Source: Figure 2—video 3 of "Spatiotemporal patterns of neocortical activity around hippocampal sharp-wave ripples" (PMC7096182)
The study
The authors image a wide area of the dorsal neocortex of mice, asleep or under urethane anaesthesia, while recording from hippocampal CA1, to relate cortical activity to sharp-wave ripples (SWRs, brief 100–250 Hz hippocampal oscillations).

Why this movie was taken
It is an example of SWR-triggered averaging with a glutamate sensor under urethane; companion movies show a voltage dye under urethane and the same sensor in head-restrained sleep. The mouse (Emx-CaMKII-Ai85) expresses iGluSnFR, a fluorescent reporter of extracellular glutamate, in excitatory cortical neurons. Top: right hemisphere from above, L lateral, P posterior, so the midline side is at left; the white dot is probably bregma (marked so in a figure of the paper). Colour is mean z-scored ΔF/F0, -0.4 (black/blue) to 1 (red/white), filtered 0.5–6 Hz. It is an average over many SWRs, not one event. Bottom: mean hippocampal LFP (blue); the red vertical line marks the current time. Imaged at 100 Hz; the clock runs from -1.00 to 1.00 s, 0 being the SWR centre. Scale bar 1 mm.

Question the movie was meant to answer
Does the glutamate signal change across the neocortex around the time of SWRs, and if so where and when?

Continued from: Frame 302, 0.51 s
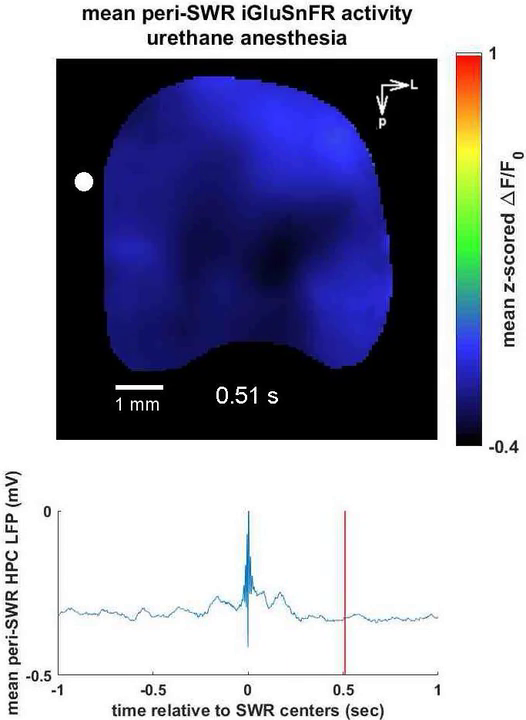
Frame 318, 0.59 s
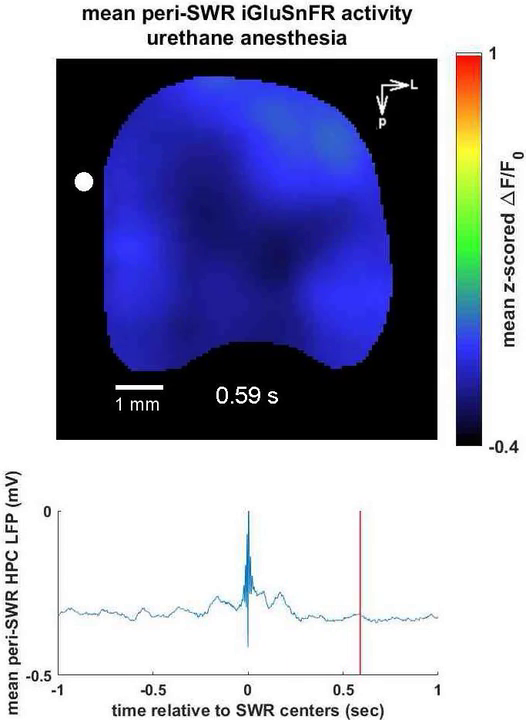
Excitatory release is recovering across most of the dorsal cortex, on area-specific schedules. Anterolateral cortex keeps its lead, rising steadily to slightly above its mean with two neighbouring foci, so its networks are probably returning to up states first. Posterolateral cortex and the probable retrosplenial focus climb to about -0.1 or above. The probable barrel-field low eases from near the floor to roughly -0.3, and probable visual cortex inside the arch recovers modestly.

A second low, in more anteromedial somatosensory cortex that is probably its limb or trunk area, barely changes at about -0.26 and now rivals the barrel-field low. It lies nearly a millimetre behind and lateral to the motor island seen earlier near bregma level, so it is not that island; the island itself is also slow, near -0.2. Recurrent or thalamic drive may be late to return through this central strip. The foci gain in place, with no clear travelling front, though averaging could hide one. The hippocampal LFP makes only a baseline-sized bump, giving no sign that CA1 drives this rebound.

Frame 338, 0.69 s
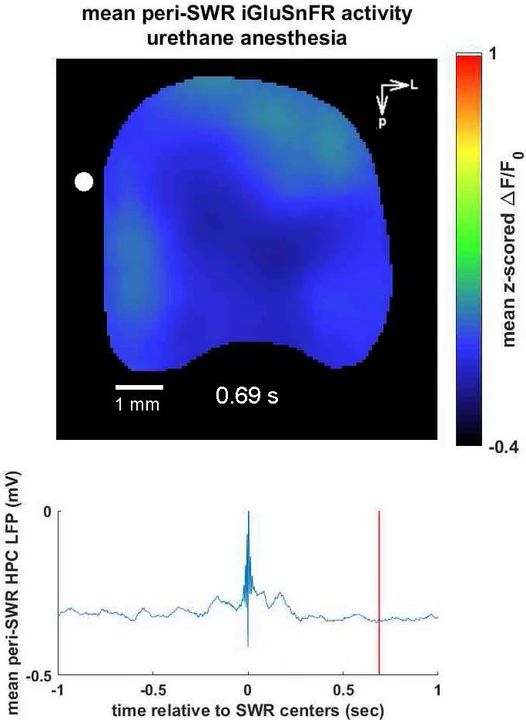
Up states are probably returning along two flanks of the dorsal cortex, while its centre lags. Over 100 ms, excitatory release in anterolateral cortex and at the frontal edge rises gradually to about 0.1. The probable retrosplenial focus climbs from about -0.05 to just above its mean and lengthens along the midline. This strip led the post-ripple decline among posterior areas and now leads the medial recovery, consistent with its networks running ahead of the arch.

Probable barrel and limb somatosensory cortex still form a joined low, but both ease by about 0.1, to between -0.15 and -0.2, so the limb area is no longer stalled; probable motor cortex beside it reaches about -0.1. Probable visual cortex recovers similarly, whereas posterolateral cortex slows near -0.05, losing its head start.

The rebound is slower than the pre-ripple rise, probably because variable slow-cycle lengths let events drift out of step with the SWR; weaker recurrent drive is also possible. The hippocampal LFP stays near baseline, offering no CA1 event to explain the recovery.

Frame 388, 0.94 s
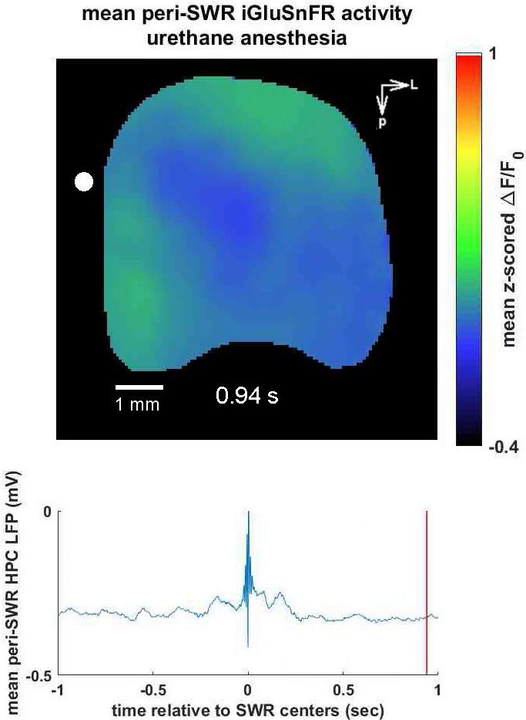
The dorsal cortex climbs back to or slightly above its mean excitatory release almost everywhere, ending the post-ripple bias toward down states. Over 250 ms, release rises steadily until about 0.90 s and then nearly levels off. The frontal–anterolateral flank and the probable retrosplenial strip reach nearly 0.2, and the strip's strongest release shifts posteriorly. Probable visual cortex rises to about 0.05–0.1. The joined central low breaks up: its posterolateral, barrel-field part fades first, leaving more anterior and medial somatosensory cortex, probably its limb area, lowest near zero, with adjoining motor cortex only slightly higher. Drive to this central patch is apparently last to return, or least well timed to the ripple.

This second high is far weaker than the one around the ripple, probably because varied cycle lengths have put the averaged up states out of step; values near the mean therefore need not signify quiet cortex. The rebound also lacks the arch, so a filter side lobe of the ripple-time peak does not explain it well. The hippocampal LFP stays within its baseline fluctuations, so this rebound has no clear CA1 counterpart.

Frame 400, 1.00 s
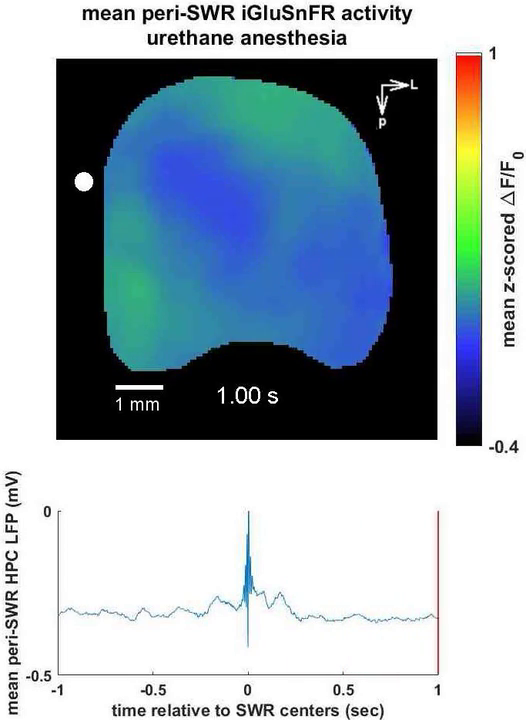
The cortex barely changes its excitatory release over these last 60 ms, so the weak second high holds as a plateau. The probable retrosplenial strip stays near 0.17, and release in visual cortex rises by about 0.01. The frontal–anterolateral flank and lateral cortex, probably somatosensory and auditory, slip by a similar amount or slightly more. The central low persists near zero in probable limb somatosensory cortex and extends slightly toward anteromedial motor cortex as its posterior end eases. These drifts are tiny, and fit networks whose slow cycles are no longer well aligned to the ripple.

The hippocampal LFP remains at baseline. Across the movie, cortical release does change around SWRs: a pre-ripple dip, a rise to a peak near the ripple that is strongest in the parietal–somatosensory arch, then a second dip and a weak rebound. Because almost all of the rise precedes the ripple, shared slow activity, or cortex biasing CA1, is more plausible than ripple output driving it, though an average cannot establish causation.

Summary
Excitatory neurons release glutamate during cortical up states and little during down states; iGluSnFR reports that release, averaged here around CA1 ripples. At -1.00 s the cortex sits near its mean. From about -0.87 s release falls, reaching the scale floor across most posterior and medial cortex by -0.5 to -0.4 s while anterolateral cortex stays near its mean. It then recovers, first laterally and along the midline, and by -0.20 s nearly the whole cortex is above its mean. Areas crest roughly front to back: anterolateral weakly at -0.17 s, the midline near 0.8 at -0.05 s, the probable parietal–somatosensory arch near 0.95 at -0.025 s, and visual and posterolateral cortex almost at the ripple. Release then collapses to a second low, at about 0.24 s anterolaterally and 0.35–0.45 s elsewhere, followed by a weak rebound to at most about 0.2 by 1.00 s, last in probable limb somatosensory cortex. The likely process is a roughly 1 Hz up/down rhythm, with recurrent and thalamic drive failing and returning on area-specific schedules, and ripples favouring one phase of it.

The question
Yes: the averaged signal changes strongly around SWRs. It is low before the ripple (-0.5 to -0.4 s), high around it and low again afterwards (0.35 to 0.45 s). The modulation is strongest in the probable parietal–somatosensory arch, with visual and midline cortex taking part, and is offset in time anterolaterally. The movie answers where and when clearly for this average, but only partly overall: it shows no variability, shuffled control or other animals, and the floor hides the true minima. The 0.5–6 Hz filter could exaggerate the flanking lows, but in the companion sleep movie, filtered alike, the arch region stays above its mean until about 0.7 s, so the filter alone does not impose a second low. Almost all of the rise precedes the ripple centre, which argues against ripple output causing it, but direction remains unproven.

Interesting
1. Anterolateral cortex runs out of step: spared by the first dip, it turns down at -0.17 s while the rest still rises, and recovers first after the second. Companion movies, with voltage dye under urethane and this sensor in sleep, also show it near its mean in the dip and low around the ripple. Its networks may lead or alternate with posterior ones. The offset is clear, its cause uncertain; unfiltered single-event phase maps in several mice would test it.

2. The probable retrosplenial strip crests about 25 ms before the arch and falls much faster, as in the companion sleep movie. Its turn comes before the ripple centre, so an earlier up-state exit is likely; ripple-linked inhibition, known from sleeping retrosplenial cortex (PMC7007963), may deepen the fall. I am fairly sure of the order, unsure of the cause. Compare up states with and without ripples, record retrosplenial interneurons, and silence CA1 output at ripple onset.

3. The mean hippocampal LFP has small bumps on both sides of the ripple, near -0.16 and 0.17 s. This symmetry suggests that ripples come in bursts and that each is counted as a centre, rather than a CA1 response that follows ripples. A companion voltage movie shows further ripple power about 0.15 s after the first ripple of a bundle, with longer cortical activity than around single ripples. My confidence is moderate, since volume conduction or a slow rhythm could contribute; separating single from bundled ripples in this sensor would test it.

